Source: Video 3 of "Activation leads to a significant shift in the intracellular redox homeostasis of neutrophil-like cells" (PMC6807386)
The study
The authors make a human myeloid line, PLB-985, stably expressing the redox sensor roGFP2 in the cytoplasm, differentiate it into neutrophil-like cells (DMSO, interferon-gamma), and follow the sensor when cells meet PMA or bacteria.

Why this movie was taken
It is one of eight single-cell movies (Videos 2-9) cut from a live confocal recording; this one follows "Cell 2". Cells were mixed with antibody-opsonized E. coli expressing mCherry, 100 per cell, without inhibitor. roGFP2 is excited at 405 and 488 nm; a higher 405/488 ratio means a more oxidized sensor. An opening card shows a green overview (presumably roGFP2) with eight outlined cells, Cell 2 in blue, beside a ratio-time plot. The closing card shows two false-colour ratio images, normalized scale 0.1 (blue) to 1.0 (red), Cell 2 outlined in blue. The layout between was not checked. Printed clocks: 19.5 and 28.98 min on the ratio images; the opening card says 19.95-29.97 min. Scale bar 5 µm.

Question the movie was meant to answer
Does the cytosolic roGFP2 ratio of this single cell change during co-incubation with bacteria, and if so when and how fast?

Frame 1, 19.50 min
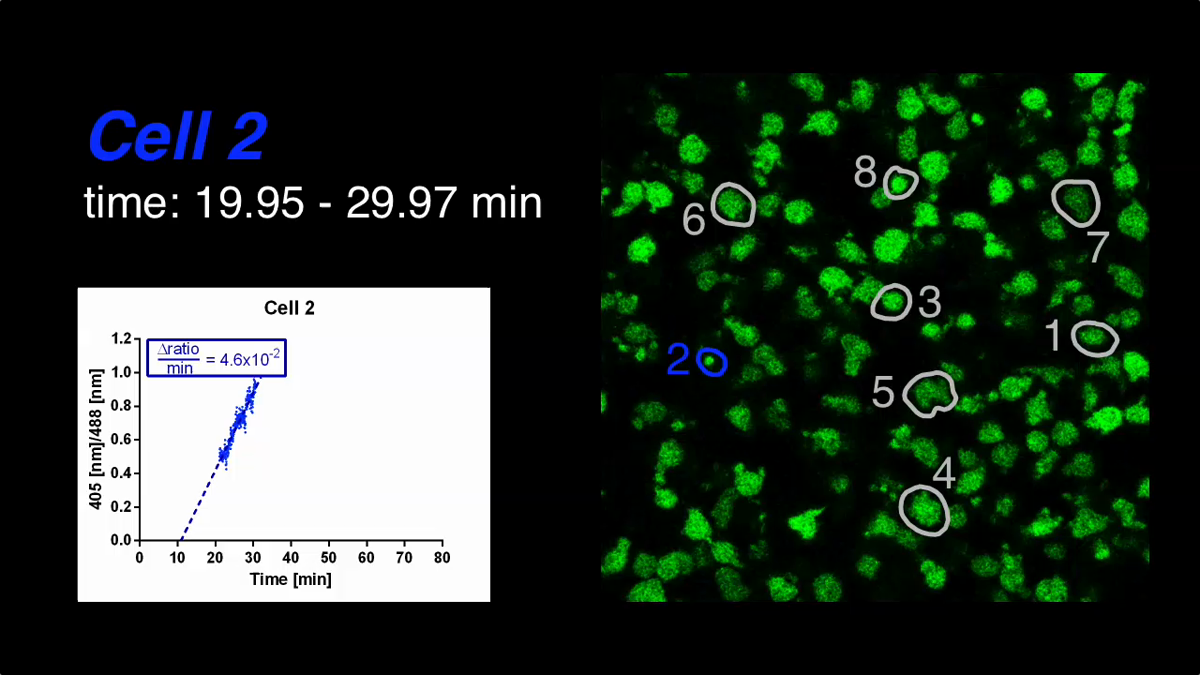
Neutrophil-like PLB-985 cells are being challenged with antibody-coated E. coli, which Fc receptors normally recognise and engulf. In neutrophils, engulfment switches on NADPH oxidase, which moves electrons from cytosolic NADPH to oxygen in the phagosome. The resulting superoxide becomes H2O2, and myeloperoxidase can turn that into HOCl. Cytosolic roGFP2 asks whether this oxidative burst reaches the cell's own interior: its thiol pair normally follows the glutathione pool through glutaredoxin, but strong oxidants such as HOCl can also oxidise it directly (PMC5839695).

This card summarises the recording rather than showing a live state. Sensor fluorescence varies widely among the cells, which is why a ratio is needed. The object outlined as Cell 2 is a compact spot about 4 µm across, but the overview best matches the companion whole-field recording near 30.7 min, so it need not show the cell's size at the start of filming. Its plotted ratio rises from about 0.5 near 21 min to about 0.9-0.95 near 30-31 min (fitted slope 0.046 per min), but in steps: flat at first, then climbing to about 0.73 by 25.5 min, pausing for some 2 min, and climbing again. Oxidation therefore builds over minutes, with pauses. The dashed line reaching zero near 11 min is extrapolation, not a measured onset; no earlier baseline is plotted. Bacteria are not shown here, so contact or uptake by Cell 2 remains unestablished.

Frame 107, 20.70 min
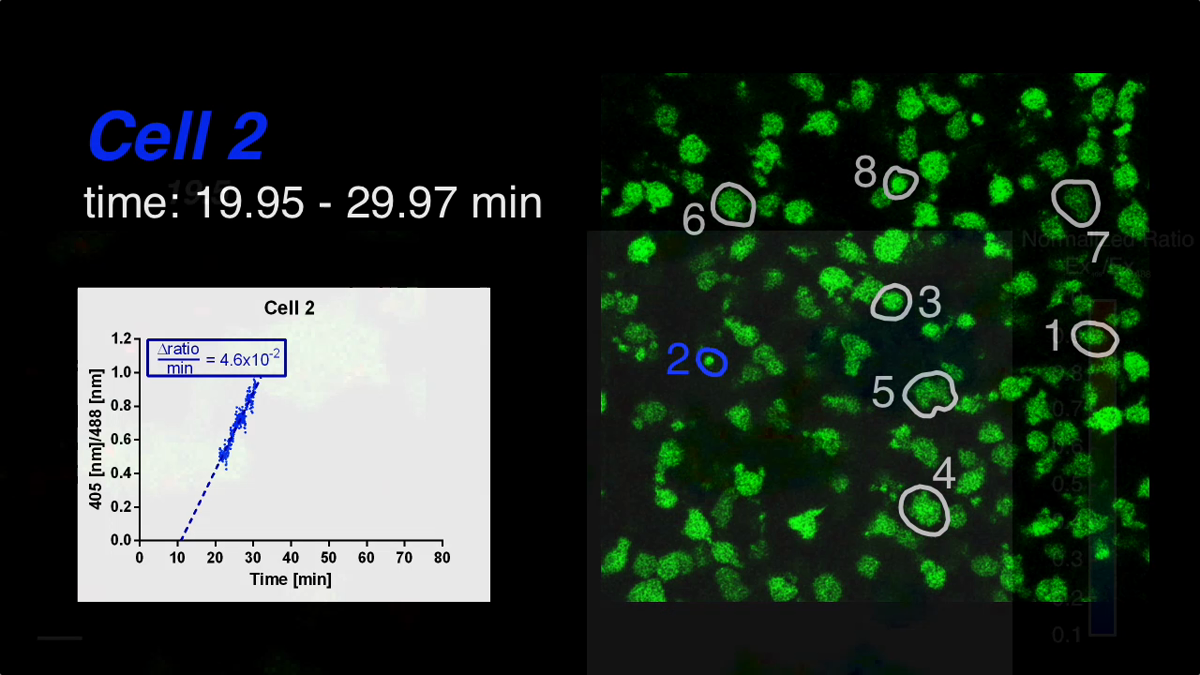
The cells have not visibly changed: the overview and plot are the same still images, now fading into the live recording, whose emerging clock still reads about 19.5 min. No oxidation can therefore be assigned to this interval. Sensor-bearing cells are just appearing in the incoming view, but too faintly to judge whether Cell 2 touches or contains bacteria.

The plot shows Cell 2's ratio still rising at its last points, so the roGFP2 pool has not visibly saturated and does not return toward the reduced state. It does pause, near 0.73 at about 25.5-28 min and again near 0.84 before the end. During the climbs oxidant input is probably outpacing reduction by the NADPH-dependent glutathione system, while the pauses suggest that the two came briefly into balance, though the ratio alone cannot distinguish more oxidant from weaker reduction. The plotted points run from roughly 21 to 31 min, while the card says 19.95-29.97 min, so timings read from the plot are uncertain by a minute or two.

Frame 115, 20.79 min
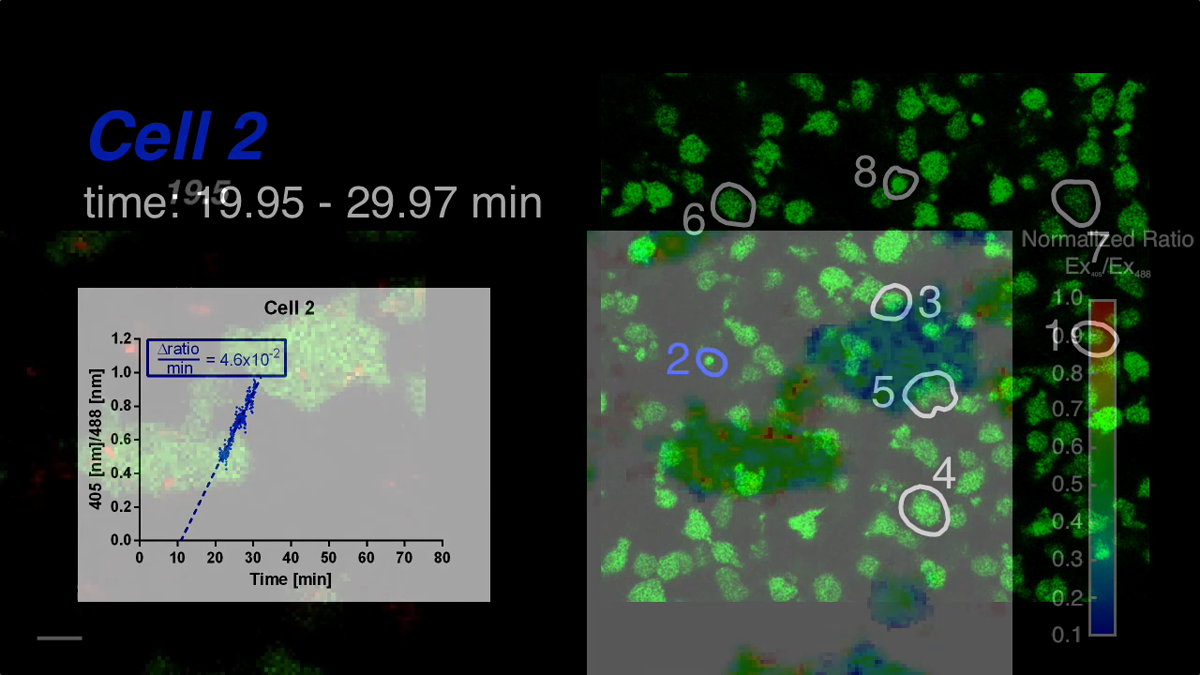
The cells are held at one moment, since the emerging clock still reads 19.5 min, but the incoming view now shows that neighbouring cells differ in redox state. In the lower of two large cells, cytosolic roGFP2 sits mostly near 0.4-0.5, while its upper neighbour reads about 0.2-0.3, although the fading overlay makes these values approximate. The lower cell is therefore the likelier Cell 2, matching the plot's starting ratio near 0.5, but no outline confirms it yet. If so, its oxidation probably began before this window. The highest ratios lie along its edge and its thin extension, where little sensor makes ratios noisy, so they need not mark local oxidant entry.

Small mCherry spots, probably E. coli, overlap both cells and also lie outside them. Contact is therefore plausible, but one optical plane cannot prove uptake. Overlap alone does not predict oxidation here; differences in phagosome sealing or oxidase activation could explain the contrast.

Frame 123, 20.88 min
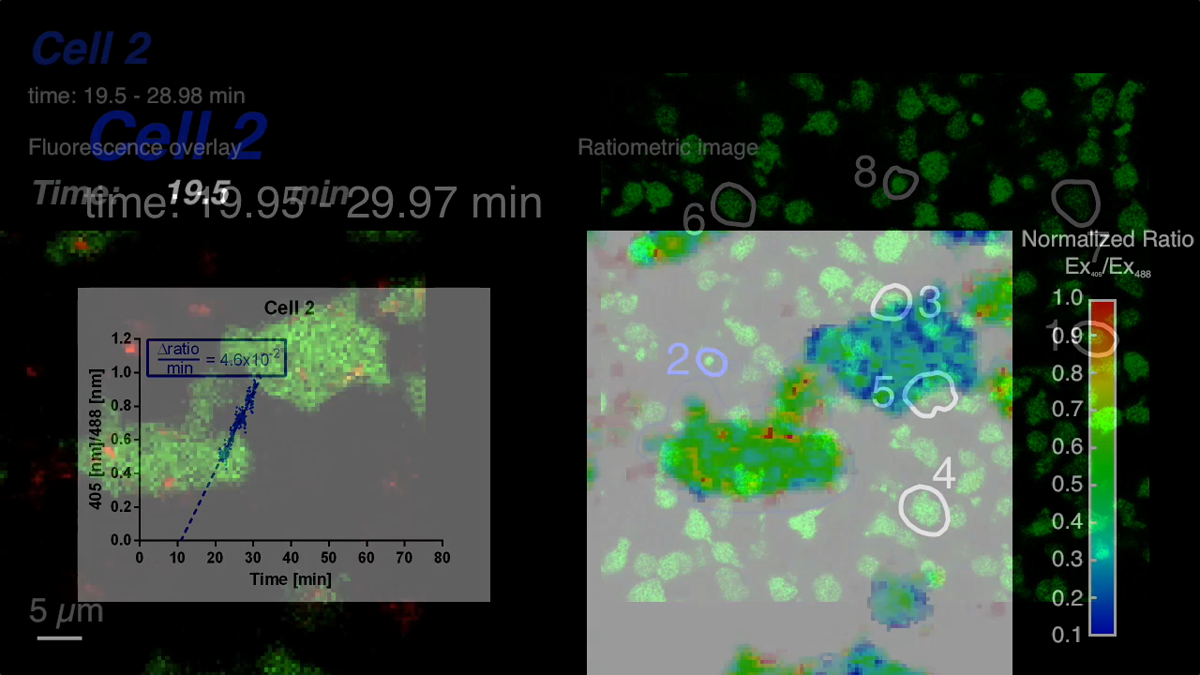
The cells are still held at the 19.5 min clock, so no redox change has occurred here. The clearer view strengthens the contrast between neighbours: roGFP2 in the lower cell now reads mostly about 0.5, while the upper cell stays near 0.2-0.3. Both cell bodies fluoresce well above background, so the difference probably reflects sensor oxidation rather than poor signal. The connecting extension is dimmer, which supports treating its high ratios cautiously.

By the scale bar the lower cell is roughly 20 µm long and 8 µm wide, a spread, elongated shape typical of adherent phagocytes. It looks nothing like the small spot marked as Cell 2 in the overview, but that overview appears to come from about 11 min later in the recording, so the mismatch does not count against it. The identification still rests on ratio alone.

The mCherry spots are about 1-2 µm, the size of single E. coli. A few overlap both the oxidised and the reduced cell, so uptake and its link to oxidation remain open.

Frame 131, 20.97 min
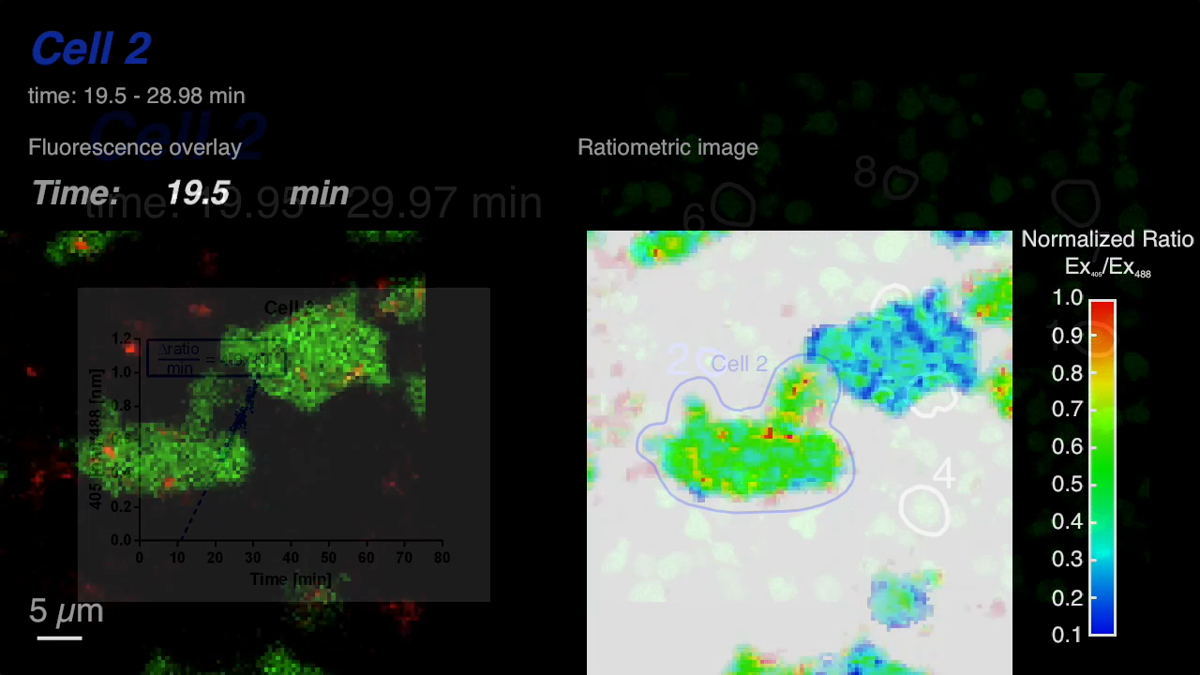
The authors' outline now settles which cell is being followed: the elongated lower cell is Cell 2, so the ratio-based identification was right. The clock still reads 19.5 min and no cell has changed, so this is its starting state. Its roGFP2 already reads mostly about 0.5-0.6, against roughly 0.2-0.3 in the upper neighbour. In the companion recording of the wider field, most cells read only about 0.15-0.2 during the first 5 min and about 0.3 near 20 min, so Cell 2 was probably oxidised before this clip begins and is ahead of most of the population.

The outline includes the thin extension, which reaches or nearly touches that neighbour. The ratio drops sharply where they meet. Soluble roGFP2 would even out within seconds to minutes across an open bridge, so the two cytosols are probably separate. Since both cells share the medium and mCherry spots overlap both, Cell 2's oxidation more likely reflects its own phagosomal or oxidase activity than oxidant bathing all cells equally, though uptake remains unproven.

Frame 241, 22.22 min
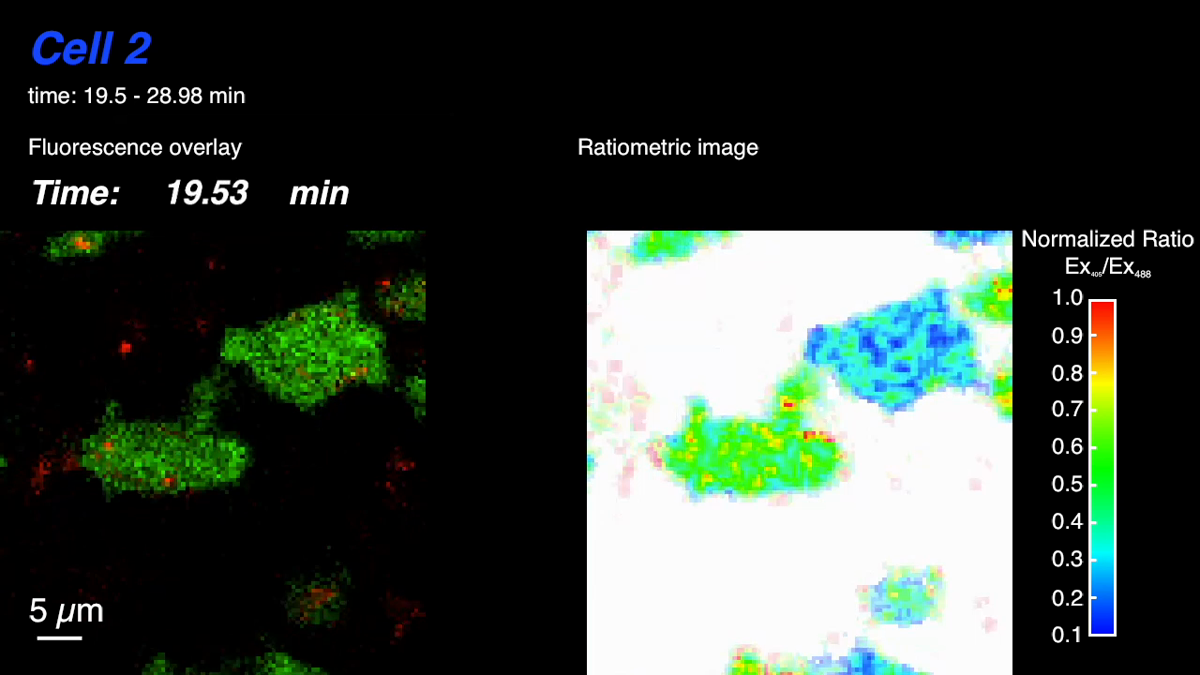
Cell 2's redox state has barely had time to move, because the clock has advanced only from 19.5 to 19.53 min, about 2 s. At the plotted rate its roGFP2 ratio should rise by less than 0.002. High-ratio pixels are no more frequent than before, about a tenth of the cell body, so there is no sign of a sudden burst of oxidant. Their positions also reshuffle between images, which marks them as noise and argues against fixed oxidation sites beside phagosomes.

The average contrast between cells persists: Cell 2 still reads about 0.5-0.6 and its neighbour about 0.2-0.3, though 2 s is too short to test whether their cytosols are connected. Cell 2's extension looks thinner and dimmer, which could be membrane movement or a small focus shift.

The mCherry spots over Cell 2 keep nearly the same places, as attached or engulfed bacteria would. A bright spot outside the cells also stays put, so this stability does not prove uptake.

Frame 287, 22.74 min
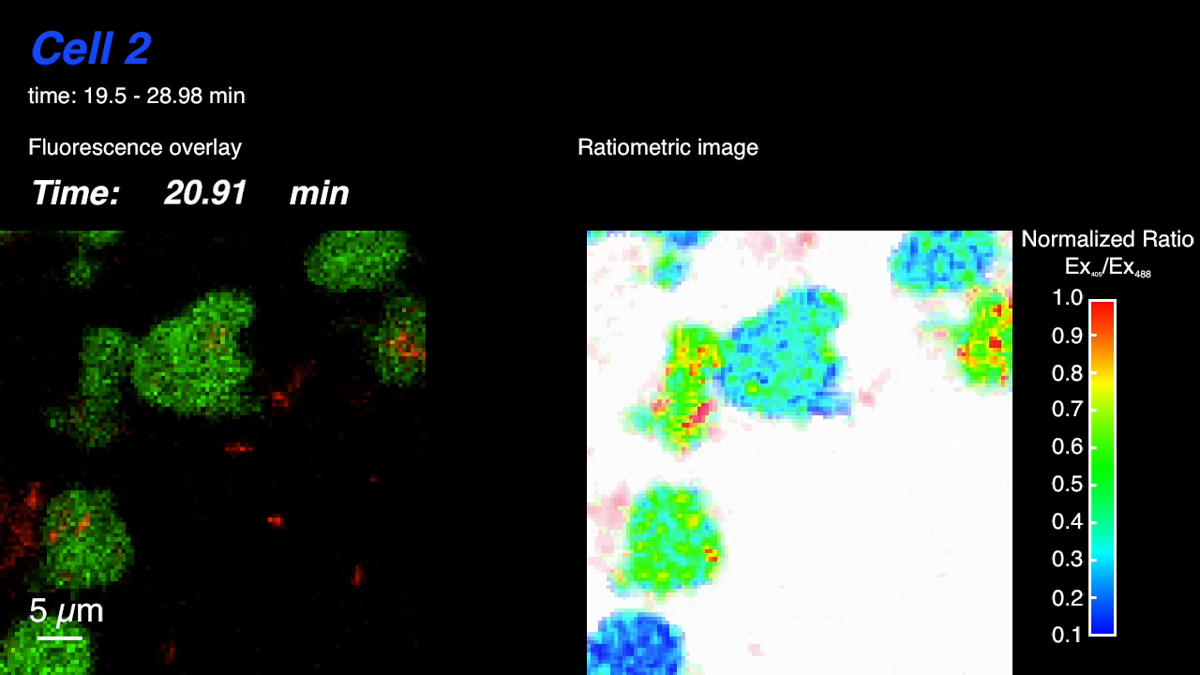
Cell 2 is displaced about 14 µm and shortens from an elongated 20 µm body to a compact 12 µm one, but crawling is not the best explanation. Nearly all the movement comes before 20.3 min, in jumps of up to 4 µm within 4 s, far faster than neutrophils crawl; it then stays within about 2 µm. The large neighbour jumps partly in step with it, while another cell moves less than 0.5 µm per step, so the field itself is not drifting. Loosely attached cells are probably being pushed by fluid or by one another, although the rounding could be Cell 2's own contraction.

Cell 2's roGFP2 ratio does not rise: it averages about 0.58 at first and 0.53-0.55 by the end. Oxidant supply and thiol reduction therefore look roughly balanced, at an already raised level.

Two or three mCherry spots travel with Cell 2 through the jumps, so these bacteria are probably attached or engulfed rather than overlapping by chance. From about 20.5 min a clump of mCherry also lies against its side. The neighbour carries mCherry signal yet reads only about 0.3-0.35, so bacterial association alone does not predict strong oxidation.

A dim, oxidised body intermittently appears beside the neighbour after Cell 2 departs. The earlier "extension" may therefore have belonged partly to another cell moving through the focal plane.

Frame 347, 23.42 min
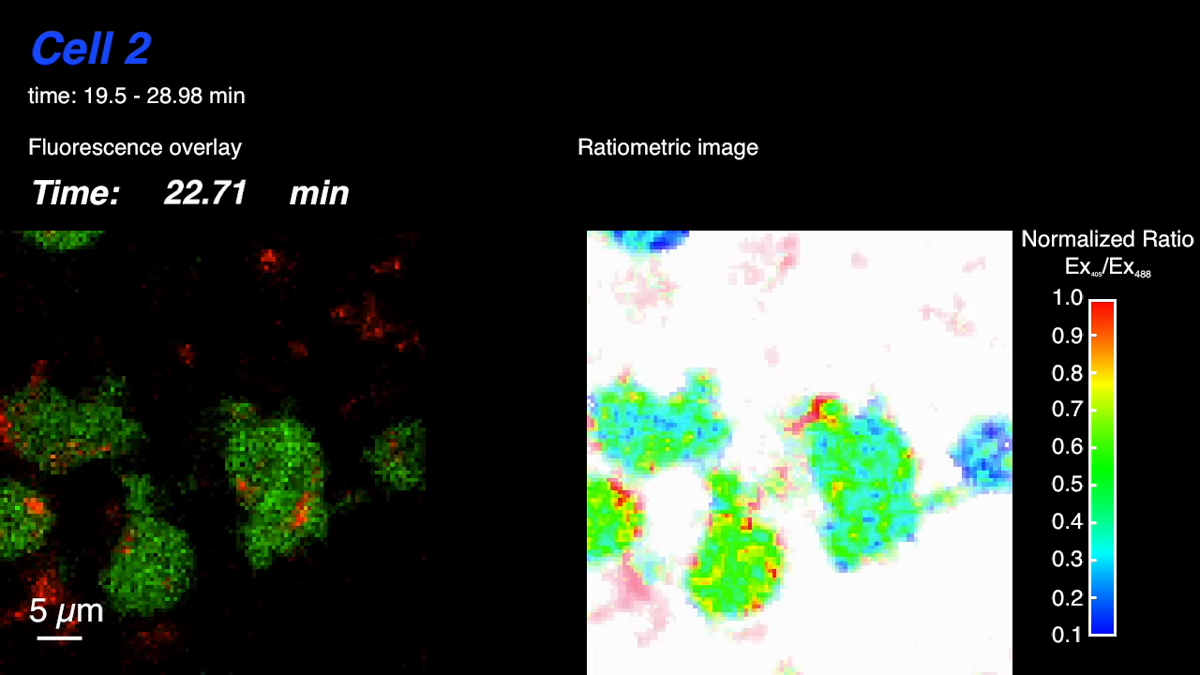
Cell 2's cytosol starts to oxidise further: its roGFP2 ratio stays near 0.55 until about 21.6 min, then climbs to about 0.65 by 22.7 min, roughly 0.08 per min. The break from a flat ratio to a rising one means that oxidant input has begun to outpace reduction. The rise follows about a minute during which a clump of mCherry bacteria lay against the cell, as would be expected if uptake had just started the oxidase, but engulfment is not seen and one coincidence cannot establish the cause.

At 21.6-21.8 min Cell 2 is carried about 13 µm in some 14 s, too fast for crawling. It overlaps its own previous position at every step, so it remains identifiable. Another cell moves the same way more slowly, the large reduced neighbour drops out of the focal plane, and a third cell stays fixed, which points to fluid flow over unevenly attached cells rather than field movement.

By 22.7 min Cell 2 has put out a short lobe, so its cortex still seems able to remodel. A larger cell now beside it overlaps brighter mCherry signal yet reads only about 0.45, again suggesting that oxidation depends on what follows contact, such as phagosome closure or oxidase activity.

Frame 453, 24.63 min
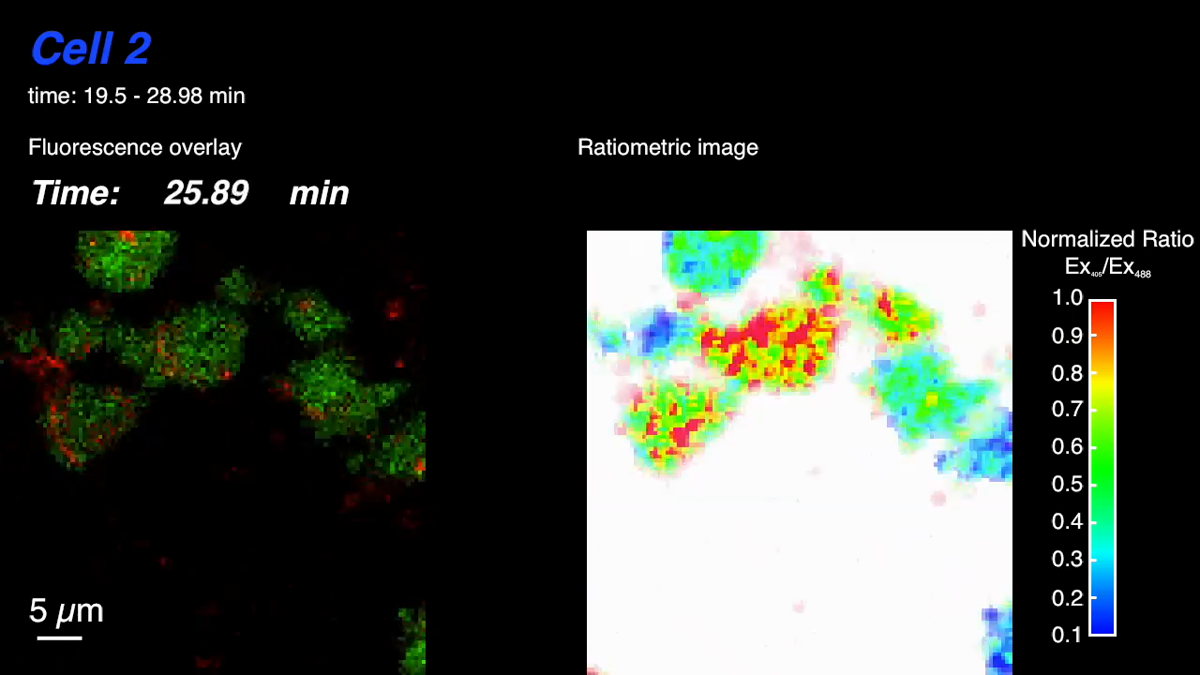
Cell 2's cytosol is now clearly becoming more oxidised, and then it pauses. Its roGFP2 ratio climbs from about 0.65 to 0.8 between 22.7 and 24.6 min, at about 0.08 per min, faster than the overall fitted slope, and then stays near 0.8 until 25.9 min. Oxidant reaching this cytosol first exceeds what glutathione and NADPH can reverse; the pause suggests that supply and reduction came briefly into balance, or that one round of phagosomal oxidant production faded. The large neighbour stays near 0.5 throughout despite overlapping mCherry, so bleaching or a shared optical change is unlikely. High-ratio patches spread through the cell body, as expected for a diffusible sensor, though weak signal adds noise.

mCherry spots repeatedly lie within Cell 2's outline as it moves, which favours attached or engulfed bacteria. It travels about 15 µm relative to the large neighbour and changes shape, but most of this happens in the first 1.5 min at apparent speeds above those of crawling neutrophils, so active motility and passive transport cannot be separated.

A bacteria-bearing neighbour also rises, from about 0.45 to 0.7, over the same minutes, and a smaller cell touching the large neighbour reads about 0.7-0.75. Cells thus respond on separate schedules.

